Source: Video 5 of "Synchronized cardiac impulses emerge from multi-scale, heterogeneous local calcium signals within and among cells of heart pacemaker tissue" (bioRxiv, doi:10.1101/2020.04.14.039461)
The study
The authors image calcium in intact sinoatrial node (SAN, the heart's pacemaker) dissected from 1-3-month-old C57BL mice, kept at about 36 °C and beating spontaneously. They look at subcellular and whole-cell calcium signals within and among cells and relate them to tissue structure by immunolabelling.

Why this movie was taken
It is a high-magnification view of a cell cluster in the central SAN, taken with a 20x water-immersion lens and an sCMOS camera. The tissue was apparently loaded with Fluo-4 AM (brighter grey means more calcium). Two signal types are distinguished: local calcium releases (small, in part of a cell) and action potential-induced calcium transients (throughout a cell). Single grey-scale panel, no labels, clock or scale bar; the cell at the bottom of the frame is said to be about 85 µm long. Cameras ran at 500-700 Hz in the study; this file's frame interval is not given. Some preparations received cytochalasin B to reduce contraction; whether this one did is not stated. Residual motion may remain.

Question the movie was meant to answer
What kinds of calcium signal do individual cells in a cluster show, and how do signals in neighbouring cells relate in time?

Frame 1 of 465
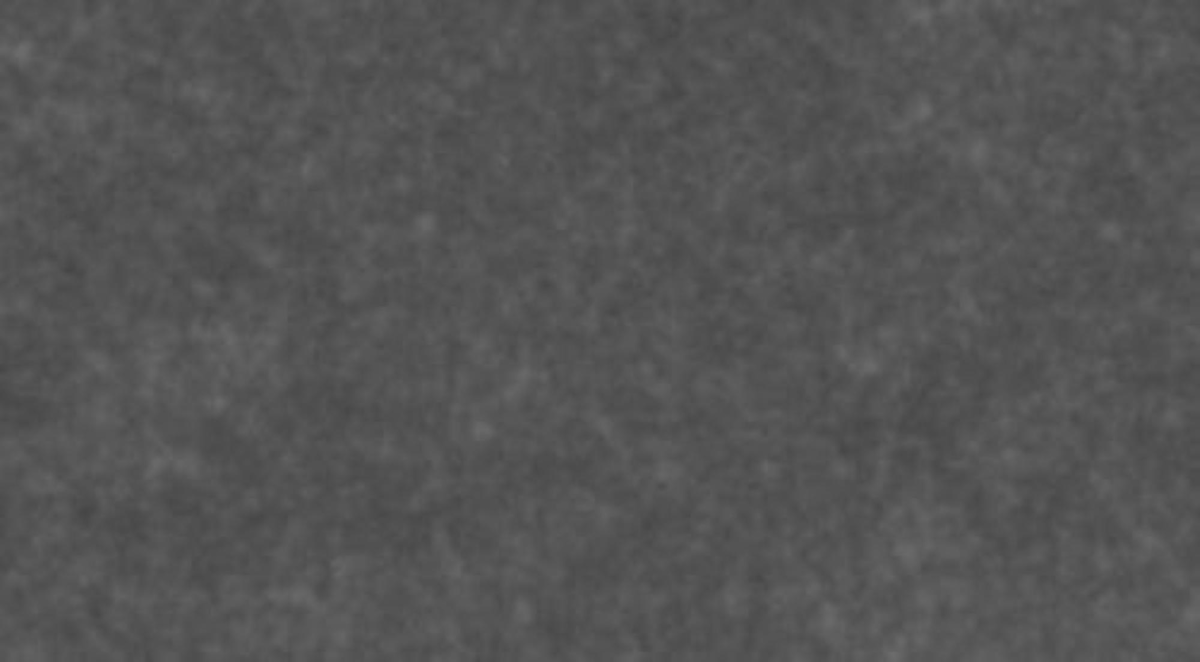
The sinoatrial node is a meshwork of small, weakly contractile pacemaker cells that set the heartbeat. Work on isolated cells shows how each one ticks: between beats, ryanodine receptors on the sarcoplasmic reticulum open and release local puffs of calcium, the sodium-calcium exchanger expels this calcium and carries inward current, and together with HCN "funny" channels and calcium channels this brings the membrane to threshold. The action potential then opens L-type channels and triggers release throughout the cell, after which SERCA refills the store. Gap junctions link neighbours electrically, though sparsely in the central node.

Fluo-4 reports free cytosolic calcium, so this movie can separate local releases from whole-cell transients and test whether clustered cells fire together, in sequence, or independently.

At this moment the cluster is quiet, probably in the diastolic interval. No cell lights up along its length, no outline separates from its neighbours, and calcium looks uniformly low. The faint mottling, including slightly brighter patches in the close-up, could be resting dye in stores or small releases, but one frame cannot distinguish either from camera noise. Silence here also doesn't show which cells are capable of firing.

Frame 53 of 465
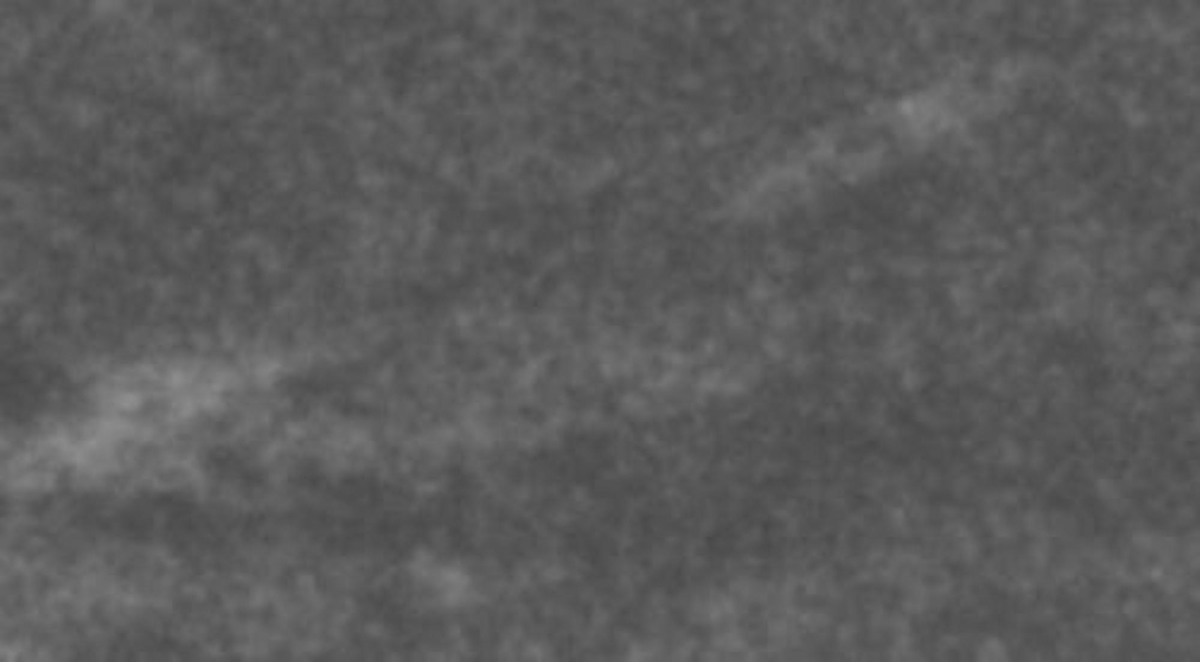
The cluster moves from quiet diastole into firing, and calcium rises in parts of some cells before others light up along their length. From about frame 22-27 a faint patch appears in the mid-cluster cell and another in a cell at the lower right; by frame 36 the first is an elongated band, with a small spot below it in a slender process leading toward the left. By frame 44 the upper of two bright regions at the left has patches too. These are probably local releases, in which ryanodine receptors recruit neighbouring release sites while the exchanger turns the calcium into depolarizing current.

The lower-left region and the slender upper-right cell behave differently: both stay at rest until about frame 50, then rise abruptly together, reaching half their height near frame 53. Both have probably fired action potentials without visible local release of their own. The upper-left signal grows gradually from local patches, so it is probably a separate cell lying against the lower-left one.

The mid-cluster cell, though earliest, remains dim and patchy. Early release therefore belongs mainly to different cells from those with abrupt transients, though this order alone doesn't prove that one drives the other.

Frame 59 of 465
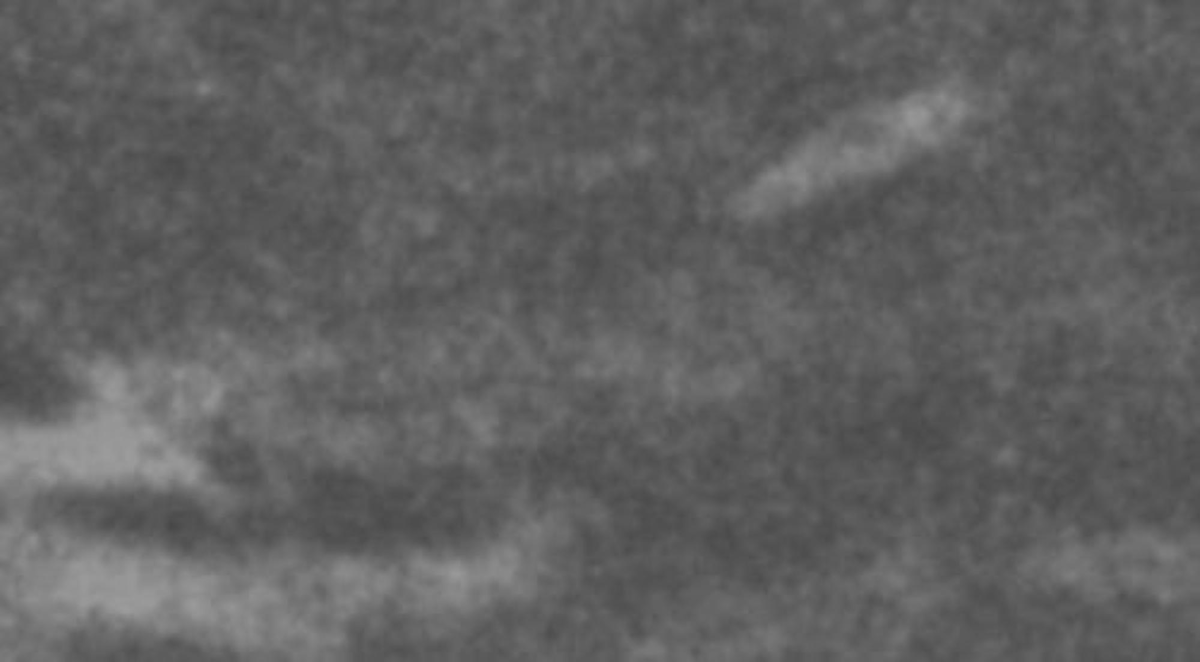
The firing now fills the long pacemaker cell at the bottom, whose left part reaches half its rise only about one frame after the lower-left and upper-right cells. A spot near its right end begins brightening from about frame 48, three or four frames before the rest, so a small local release precedes this cell's transient. The stretch between spot and left part fills by frames 57-58. The action potential probably opened L-type channels along the membrane and recruited the remaining ryanodine receptors; a rise in most of the left part at once fits this better than a wave creeping from the spot.

The lower-left cell levels off from about frame 56 while the upper-left region beside it stays dimmer. The cells hold their positions, so this pattern is calcium rather than contraction. A cell at the far lower right lights up within a frame of the others.

The mid-cluster cell gains a little further brightness, but no more than the diffuse glow now coming from out-of-focus tissue, so its early release has not become a resolved cell-wide transient. Near-simultaneous firing of separated cells suggests a shared electrical signal, although voltage isn't recorded.

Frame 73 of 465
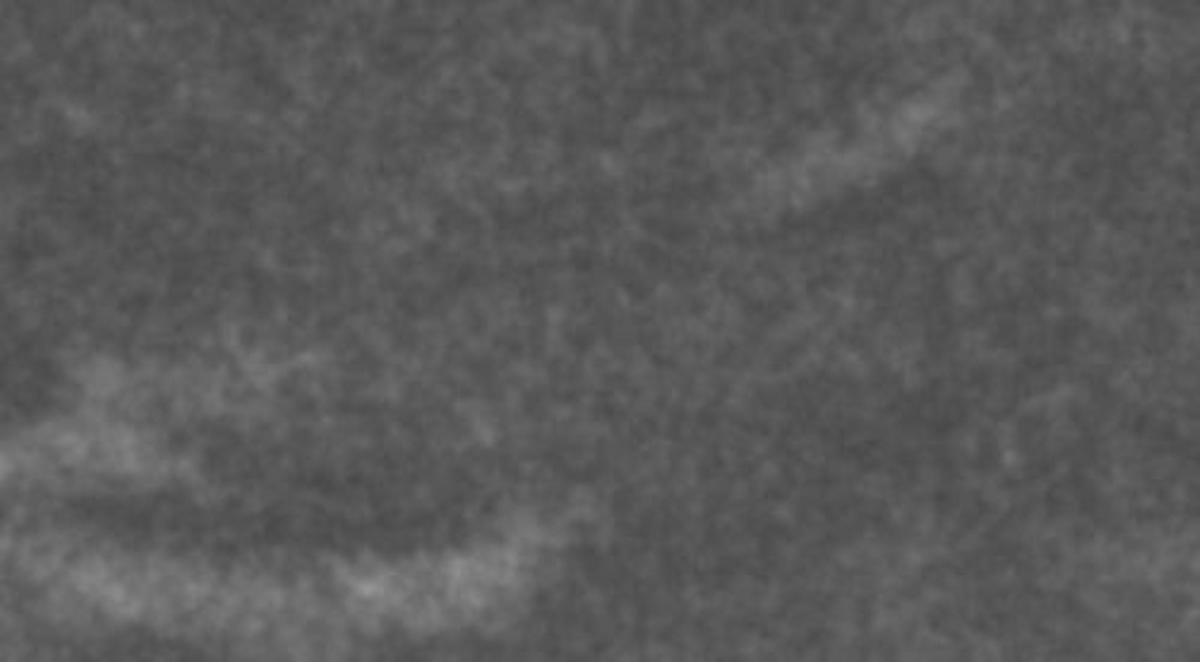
The cluster now moves from release to recovery: the firing cells hold high calcium until about frame 66, then clear it, losing roughly half by frames 72-73. Release has probably ended as ryanodine receptors close and L-type current stops, letting SERCA return calcium to the store while the sodium-calcium exchanger expels the rest. The left and upper-right cells fade along their whole visible lengths while keeping their positions, so this is calcium removal rather than movement out of focus.

The bottom cell also stays elevated longest. Its left part, brightest at the peak, drops more than its right part, which stands out by frame 73 with two brighter sites. That could reflect later release, slower local uptake, an uneven store or a second overlapping cell. The weak signal at the far lower right is more than half gone, and the mid-cluster glow fades with its neighbours, without a clear cell-wide transient of its own. The firing cells' peaks are rounded rather than cut off by the recording, so their levelling is probably real, although the dye itself may be near its limit.

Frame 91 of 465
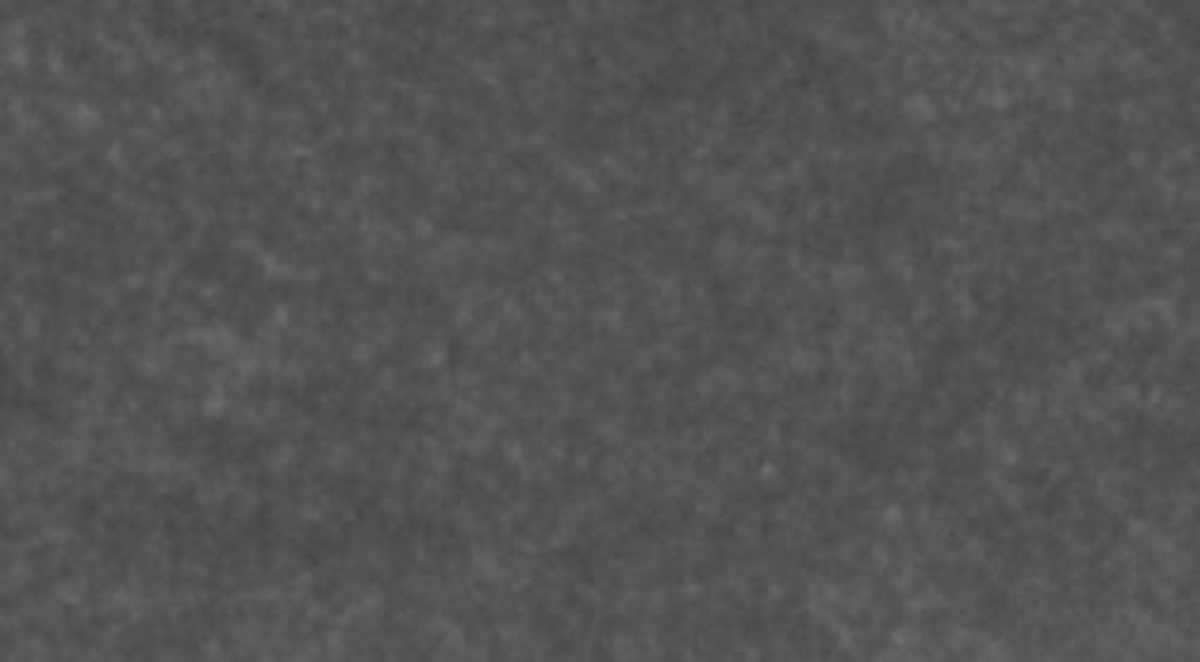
The cluster completes recovery and returns to diastole, with cytosolic calcium falling to near its starting level in every cell that fired. SERCA is probably refilling the stores while the exchanger removes the calcium that entered, and falling calcium also weakens the exchanger's inward current until new release revives it.

The cells don't finish together. The upper-right cell is nearly back to rest by frame 79 and the left cells by about frame 82, whereas the bottom cell's right part still stands out at frame 79 and fades by about frame 85. The two brighter sites there persist from frame 73 to 79, and their steady decline fits late release or slow local uptake better than a new release.

By frame 91 no cell is outlined. A faint patch near the upper-left cell's inner end could be residual calcium, fixed dye or early local release, but it barely exceeds the noise. The quiet interval doesn't yet show which cell will fire next.

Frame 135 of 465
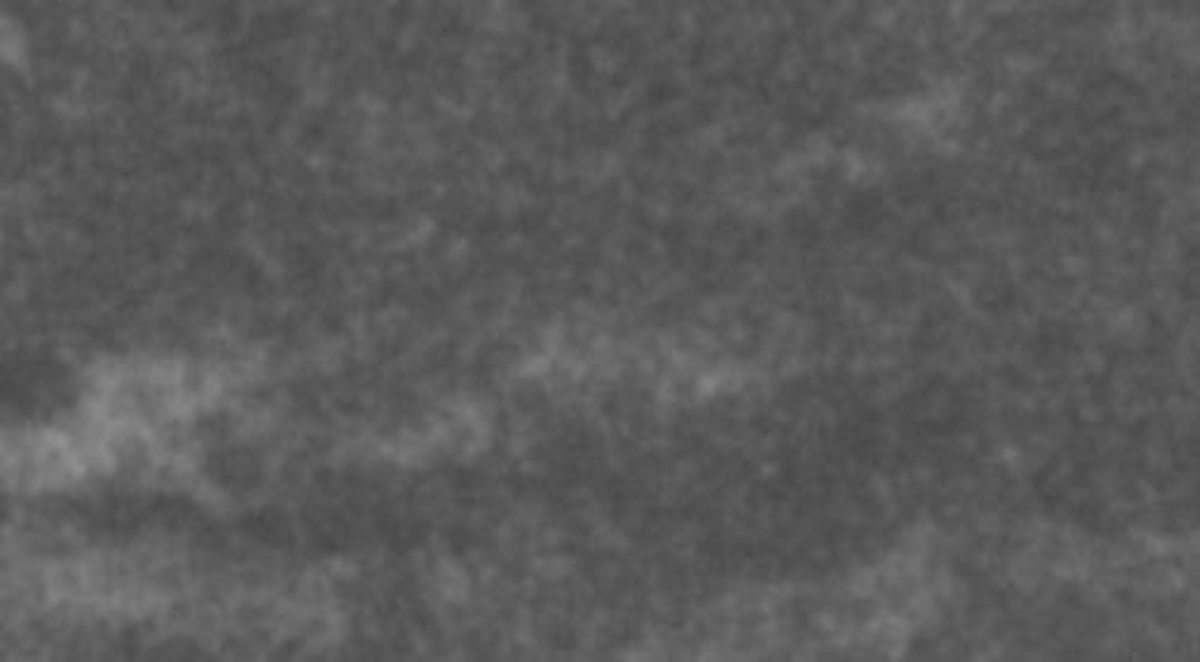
The cluster builds toward a second beat, with local releases smouldering through late diastole in several cells before an abrupt, much wider rise. A patch near the upper-left cell's inner end is clear by about frame 105; the lower-right cell follows at about frame 107 and the mid-cluster cell at about 111, so the earliest release isn't fixed to one cell.

Within the upper-left cell, activity shifts between sites: the first patch weakens as a spot nearer its outer end appears by about frame 116-120 and brightens by 128. A faint band also creeps along the slender process toward mid-cluster. Ryanodine receptor groups are probably recovering and opening at different moments, each adding exchanger current. The mid-cluster band lengthens and brightens steadily through this period.

The lower-left and upper-right cells stay at rest until about frame 131-132, then rise abruptly, as does the bottom cell's left part; all are near half their height by frame 135. An action potential probably triggers release in these cells, which again showed no visible precursor. The mid-cluster cell still shows a gradual signal rather than such an upstroke. The interval from the first firing, about 82 frames, suggests one pacemaker cycle.

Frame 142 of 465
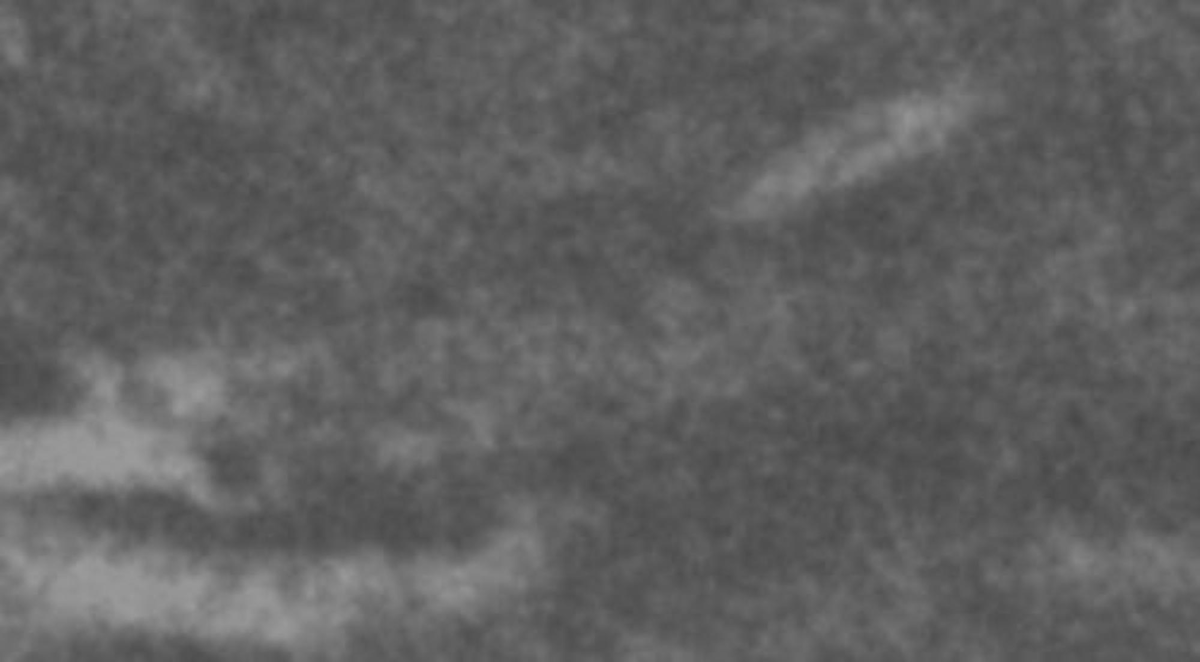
The cluster completes its second firing, and the same cells take part within about two frames of one another, so the recruitment repeats even though a different cell showed the earliest local release. The upper-right cell is already faint at frames 134-135, is half risen along its whole visible length by 136 and near full strength by 138. Near-simultaneous onset along its length fits an action potential opening L-type channels better than a wave creeping from one site.

The bottom cell again lags in places: its left part climbs through frame 139, while its right part reaches half height a frame or two later and stands out by frame 142. That recurring difference suggests a stable local property or an overlapping second cell. The cell at the far lower right rises with the others.

The lower-left cell plateaus from about frame 140 beside a patchier upper-left cell, whose signal built up from local releases; the cells keep their positions, so the pattern isn't contraction. The mid-cluster signal stays up alongside its neighbours' early plateau, then fades after about frame 141. Its last increment is no larger than the out-of-focus glow, so again no separate transient is resolved.

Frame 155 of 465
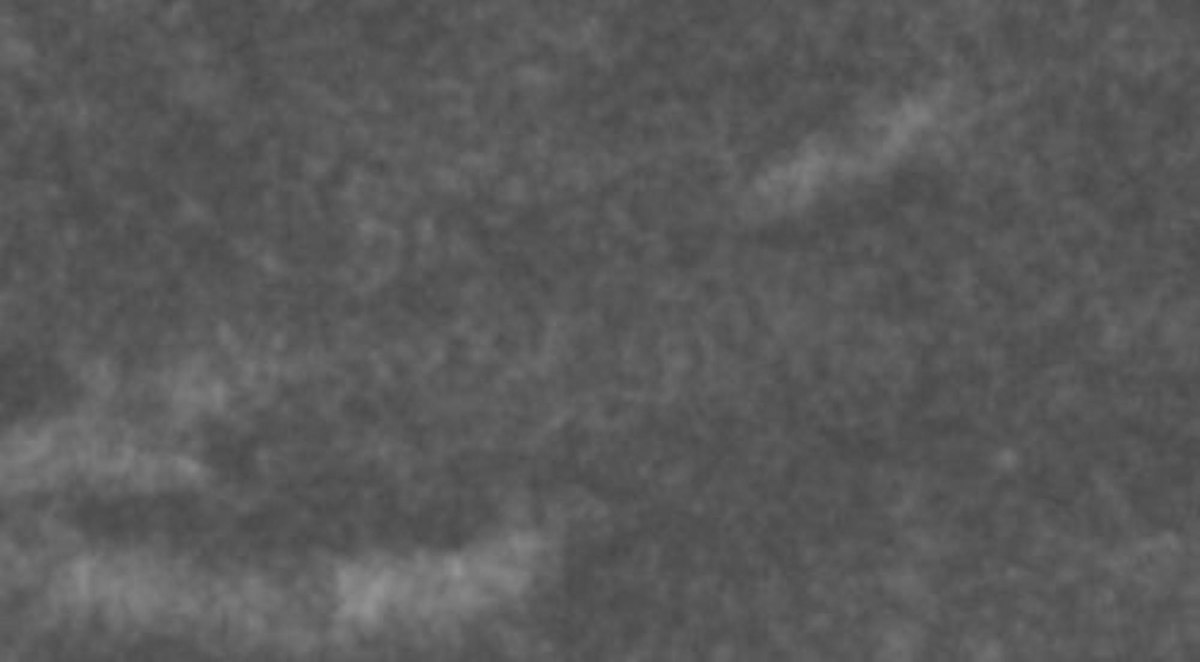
The cluster moves from release to recovery for the second time, on nearly the same schedule: calcium stays high for about a dozen frames after the upstroke, then falls from frame 149, with about half cleared by frame 155 in the fastest cells. The match with the first beat suggests that release termination, SERCA uptake and exchanger extrusion are reproducible from cycle to cycle.

The lower-left cell holds its level to about frame 148, then dims throughout its visible length, while the far lower-right signal has fallen by more than half at frame 155. The upper-right cell declines slightly later and remains outlined.

The bottom cell again recovers unevenly. Its left part drops from frame 151, leaving the right part brighter, with a fairly abrupt step between them by frame 155. Recurrence in the same place strengthens the case for a fixed difference in release timing, SERCA activity or store content. The step could also mark an overlapping second cell, so treating this as one cell remains provisional.

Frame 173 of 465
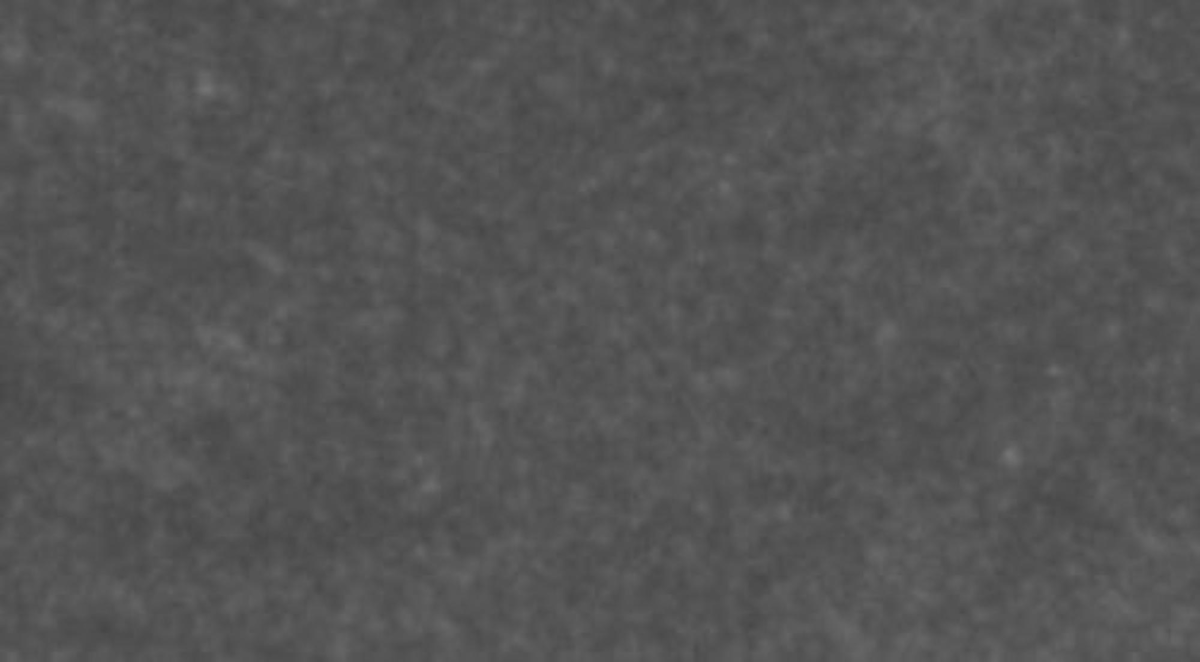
The cluster finishes its second recovery, with cytosolic calcium back near its diastolic level in all the responding cells, as SERCA and the exchanger probably complete their clearance. The upper-right and left cells are barely visible by frame 164, while the bottom cell's right part lasts until about frame 167. That is the same finishing order as after the first beat, so slow recovery there looks like a stable local property.

The step within the bottom cell stays in place as both sides fade. It fits a boundary between two overlapping cells, but doesn't prove one: if the file keeps every camera frame, these few frames last only tens of milliseconds, too short for buffered calcium to spread far even within one cell.

A very faint patch remains near the upper-left cell's inner end from frame 167 to 173, close to where the previous early release appeared. It could be residual calcium, fixed dye or the next release starting, but it hardly exceeds the noise. No cell has begun a third transient.

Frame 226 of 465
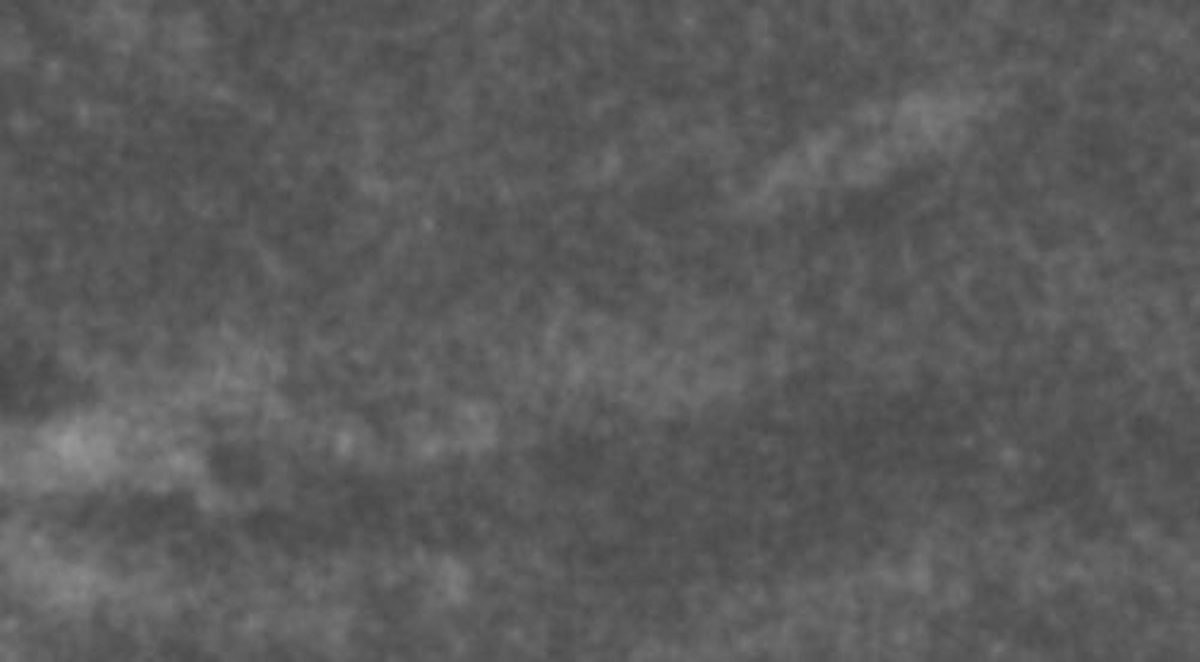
The cluster builds to a third beat after about 91 frames, and again local releases precede firing. Release begins in the mid-cluster and upper-left cells at about frames 194-197, almost together. In the upper-left cell it spreads from one patch in both directions until about frame 213, then moves on as the first part dims; in the mid-cluster cell it travels from the right end leftward and lengthens into a band by frame 217. This slow spread fits one ryanodine receptor group triggering the next by calcium diffusion. Patches also appear in the separate cell at the lower right and, by about frame 212, at the bottom cell's left end.

By frame 226 the lower-left, upper-right and bottom cells are rising sharply, the first two with almost no local signal beforehand. The upper-left cell does the opposite: its calcium is already falling from the large early release and shows no upstroke. Since the cells keep their positions, the two left regions are probably different cells. The upper-left one may have spent its local stores or left its ryanodine receptors refractory, or it may not have fired. The mid-cluster band persists as its neighbours rise.

